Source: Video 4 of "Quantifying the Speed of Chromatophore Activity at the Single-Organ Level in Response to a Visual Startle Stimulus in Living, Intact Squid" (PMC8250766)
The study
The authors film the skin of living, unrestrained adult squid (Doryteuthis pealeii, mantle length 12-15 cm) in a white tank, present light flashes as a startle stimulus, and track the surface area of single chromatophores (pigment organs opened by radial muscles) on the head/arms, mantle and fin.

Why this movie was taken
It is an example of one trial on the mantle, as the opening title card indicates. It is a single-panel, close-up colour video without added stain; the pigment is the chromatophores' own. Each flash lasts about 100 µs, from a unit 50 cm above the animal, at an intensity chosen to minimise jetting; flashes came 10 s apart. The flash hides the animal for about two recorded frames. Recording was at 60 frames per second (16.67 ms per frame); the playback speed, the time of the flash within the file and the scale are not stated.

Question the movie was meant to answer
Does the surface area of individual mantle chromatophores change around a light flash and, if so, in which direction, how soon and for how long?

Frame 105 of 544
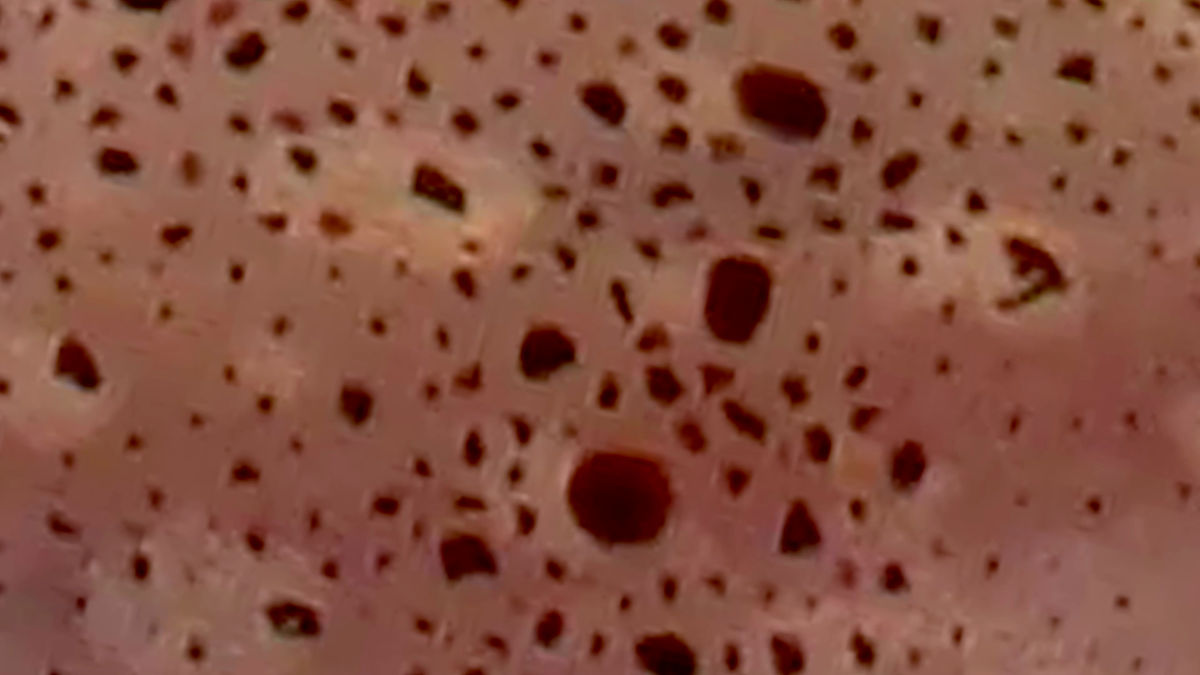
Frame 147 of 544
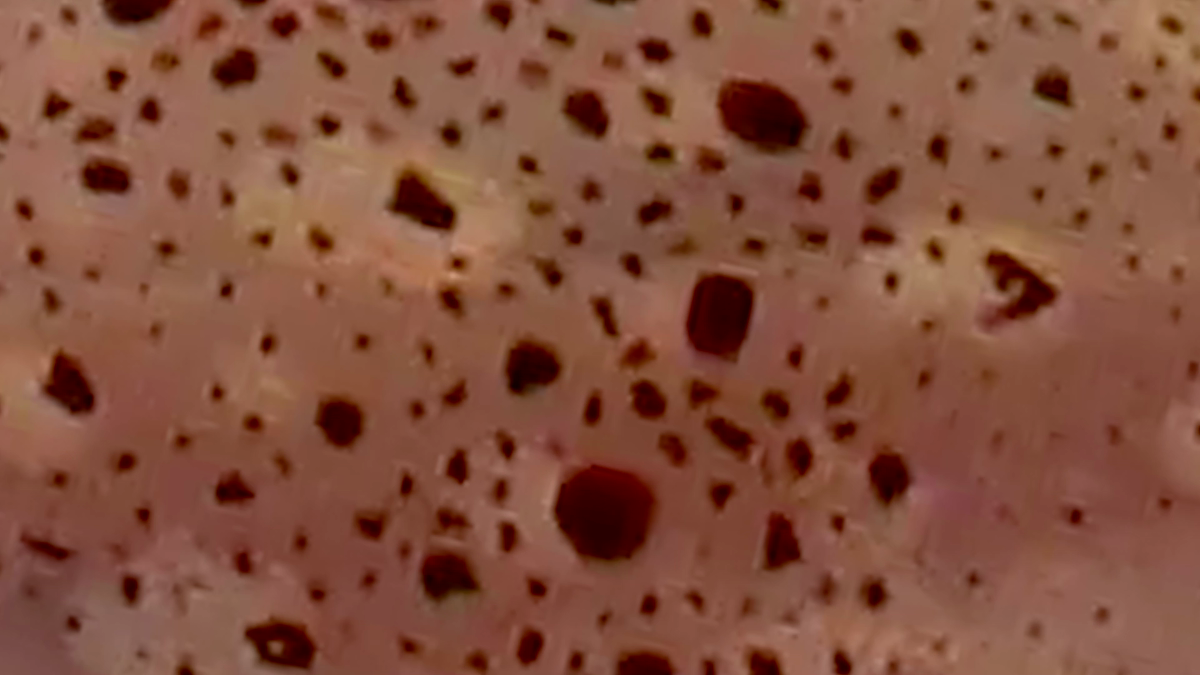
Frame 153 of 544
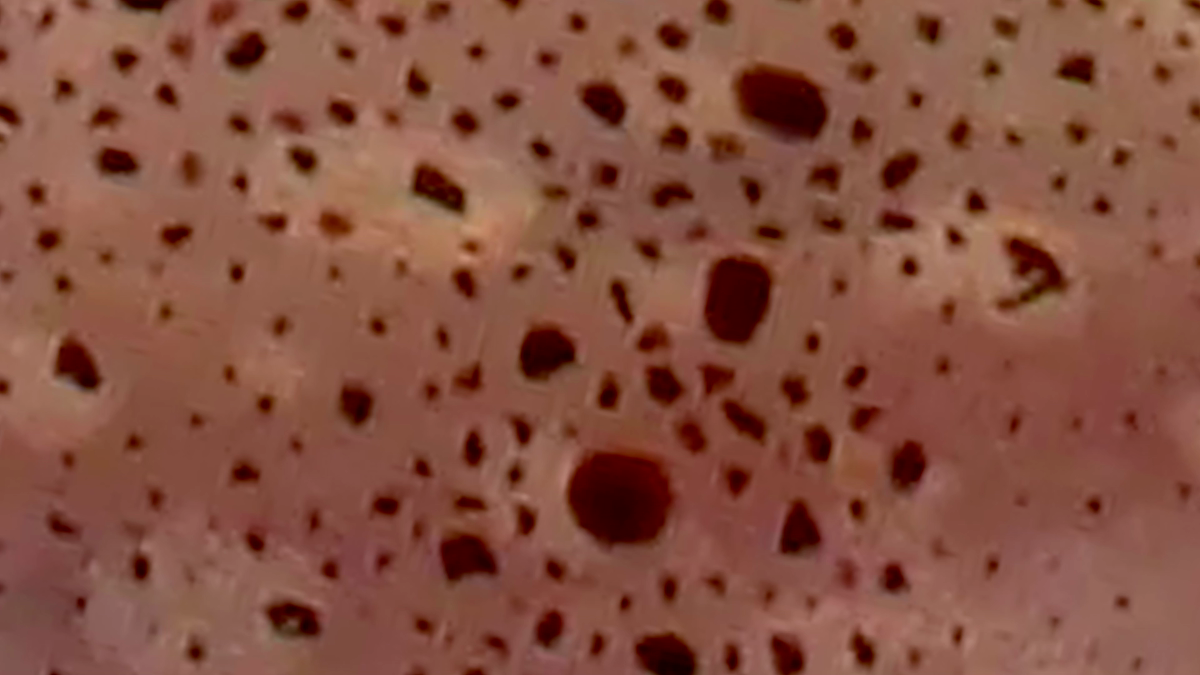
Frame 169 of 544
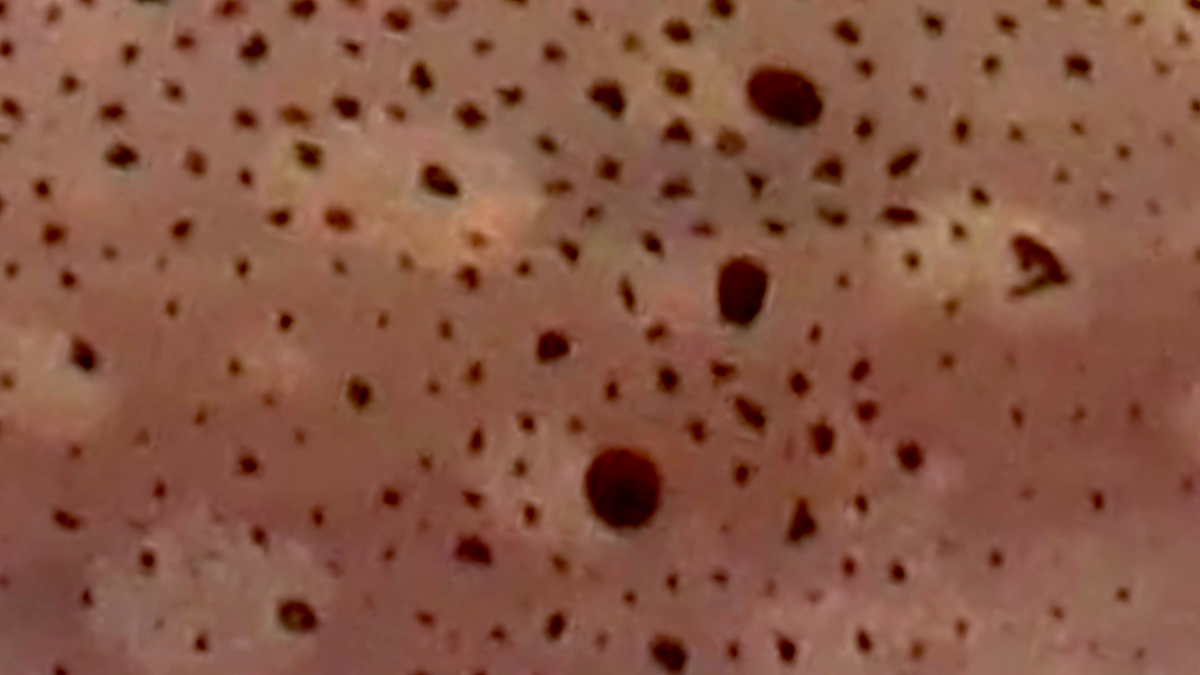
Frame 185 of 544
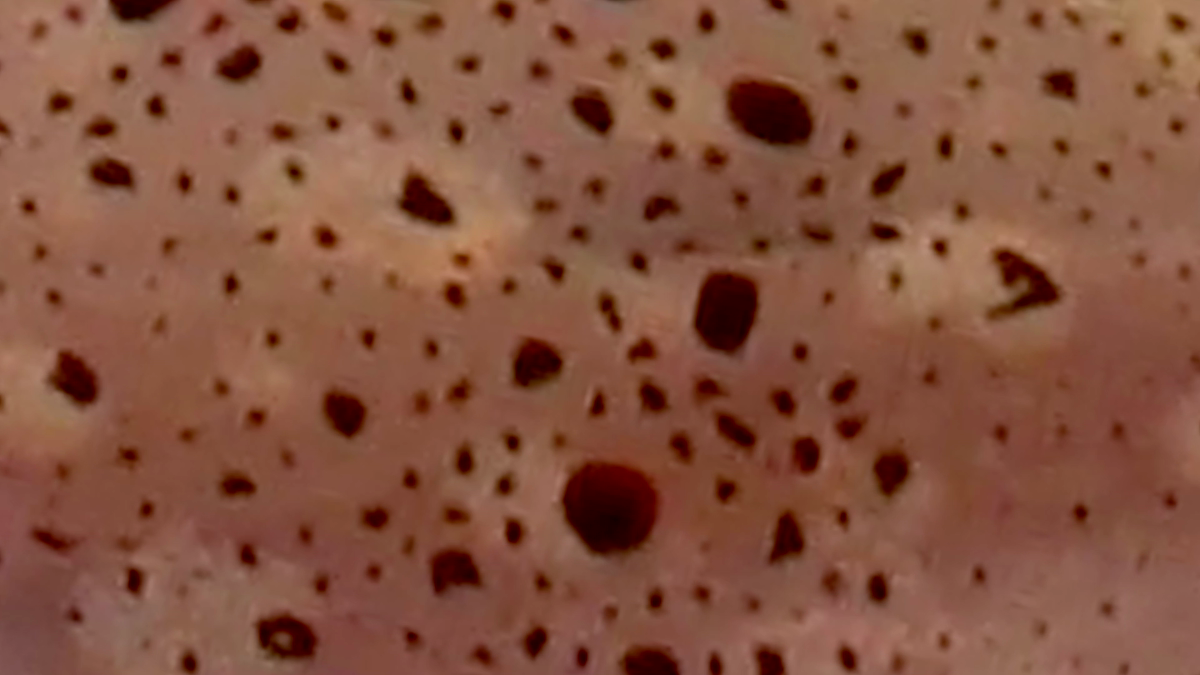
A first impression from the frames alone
Total pigment area returns, but it is shared out differently among organs. The biggest disc ends near its starting area (96%), and the summed area of about 115 organs returns fully. Yet several mid-sized organs end 60-100% above their start, while some others stay reduced. A single shared drive returning to its old value should restore each organ to its own start. The mixture suggests a retraction that resets the pattern: a common dip followed by a new balance among motor units. Rebound firing, or the onset of the expansion reported in other trials, are alternatives. The clip ends while some organs are still growing.

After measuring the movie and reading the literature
Squid skin spots dip and recover out of step
After one flash the total dark area on a patch of squid skin shrinks and returns, but single pigment spots do not: most dip early, with 13 of 105 ending more than 30% above their start, while 37 of 105 dip later and many of these are still small when the very short clip stops.

When this squid sees a flash, the pigment spots on its mantle shrink and reopen. The first reader saw that total dark area returns while single spots do not, and read this as a pattern reset. The observation holds; the reset is not supported. The decisive test, a flash-free comparison, cannot be run: the file is one event shown five times, with no image before the flash and eleven after it.

Tracking 108-146 organs at three thresholds, summed area falls to about 0.6 and ends at 1.02-1.06. The round, wedge and hollow organs end at about 1.8, 1.5 and 1.9 times their first size; the biggest disc at 0.96. The gains hold across thresholds and agree with integrated darkness. Skin tilt or zoom is under 1%.

The dip is not common to all organs. Of 105, 63 are smallest at images 4-6 and 37 at image 8 or later. Late organs are small and mostly in the upper zone: 33 of 56 there, 4 of 49 below. Because sorting by time of minimum is partly circular, I also split by zone and by the first four images alone. Both keep the difference: 24 of 41 organs not yet dipped keep falling, against 1 of 47 already dipped. Of 25 organs that end reduced, 19 are late and 22 are rising; all 13 that end above 1.3 are early. So the reduced organs are mostly caught mid-recovery.

Several results go the other way. Eight of 13 overshooters had levelled off or fallen by the last step, so a peak or a new plateau are both possible. Twelve of the 41 undipped organs rose instead. The early/late label explains only 25% of end variance. Spontaneous oscillation is known in squid, and flash-free scatter in Video 1 is 0.23-0.25, against 0.375 here.

Timing is inferred: at 60 fps the clip ends about 200 ms after the flash, when the mean mantle curves in Figure 3 have not returned. Added expansion or rebound could explain the overshoot; neither was tested.

No other movie shows a second retraction trial. In Video 2, an expansion trial, scatter returns to baseline.

The paper plots averages and notes mixed expansion and retraction, but neither the stagger nor the overshoot. In cuttlefish blanching, recovery runs through spatial groups in sequence and nearly always returns to the start. This is a new case of a known kind, from one trial.

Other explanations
1. Pattern reset: common dip, then a new stable balance (0.15). For: 8 of 13 overshooters had levelled off or fallen; end ratios are weakly grouped in space (Moran 0.19, p=0.001, k=5; only 0.11, p=0.10 at k=2). Against: the dip is not common, and 22 of 25 reduced organs are still rising. Video 2 scatter returns to baseline, but that is an expansion trial.
2. Flash-evoked expansion or post-inhibitory rebound in some early organs (part of the best reading; not separable here). For: the three biggest discs do not overshoot, 13 early organs do. Against a size rule: rho -0.10, p=0.45 in the early set.
3. Ongoing spontaneous oscillation alone (0.15). For: known in squid; Video 1 flash-free scatter is 0.23-0.25 for all organs, 0.19-0.21 for larger ones. Against: main movie 0.375 for all, 0.348 for larger, but in a different framing. No flash-free interval exists in this trial, so it cannot be excluded.
4. Image artefact (0.05). For: small organs, low-resolution compressed video; all late organs are under 700 px. Against: four thresholds, integrated darkness and the eye agree; small organs in the lower zone do not behave this way.
5. Pigment colour class: end ratio unrelated to core colour (rho 0.05, p=0.6), but colour is poorly resolved.

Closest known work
PMC10322717 (Woo et al. 2023, opened) is nearest: cuttlefish blanching at single-organ level. Same: fast shrinkage, then recovery by spatial groups in a reliable sequence; return to the starting neighbourhood in 16 of 17 trials, to another pattern once. Differs: cuttlefish, looming stimulus, seconds. Left as new: staggering of the dip itself, in squid, after a flash, within about 0.2 s (inferred), in one trial.
PMC3069962 (Suzuki et al. 2011, passages opened): squid mantle organs oscillate continually; synchronised groups are not fixed and do not cross feature/background borders. Differs: no flash, semi-intact animal.
PMC8250766 (source, opened): averaged retraction and expansion.
PMC13345625 and PMC12303566: search abstracts only, not opened.

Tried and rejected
Size and core colour as predictors of the end ratio: no relation. Threshold dependence: gains and the late set persist. Tilt or zoom: 0.8%. A travelling wave: minimum time is clustered (Moran 0.25, p=0.0005), but in the upper zone 33 late organs are mixed with 23 others, so a wave was not shown. 'All overshooters are still growing': rejected, 5 of 13 are. Video 1 as a repeat of staggering: no; its organs expand in two peaks shared by all three clusters. The five loops were counted as one event. A flash-free control cannot be run here.

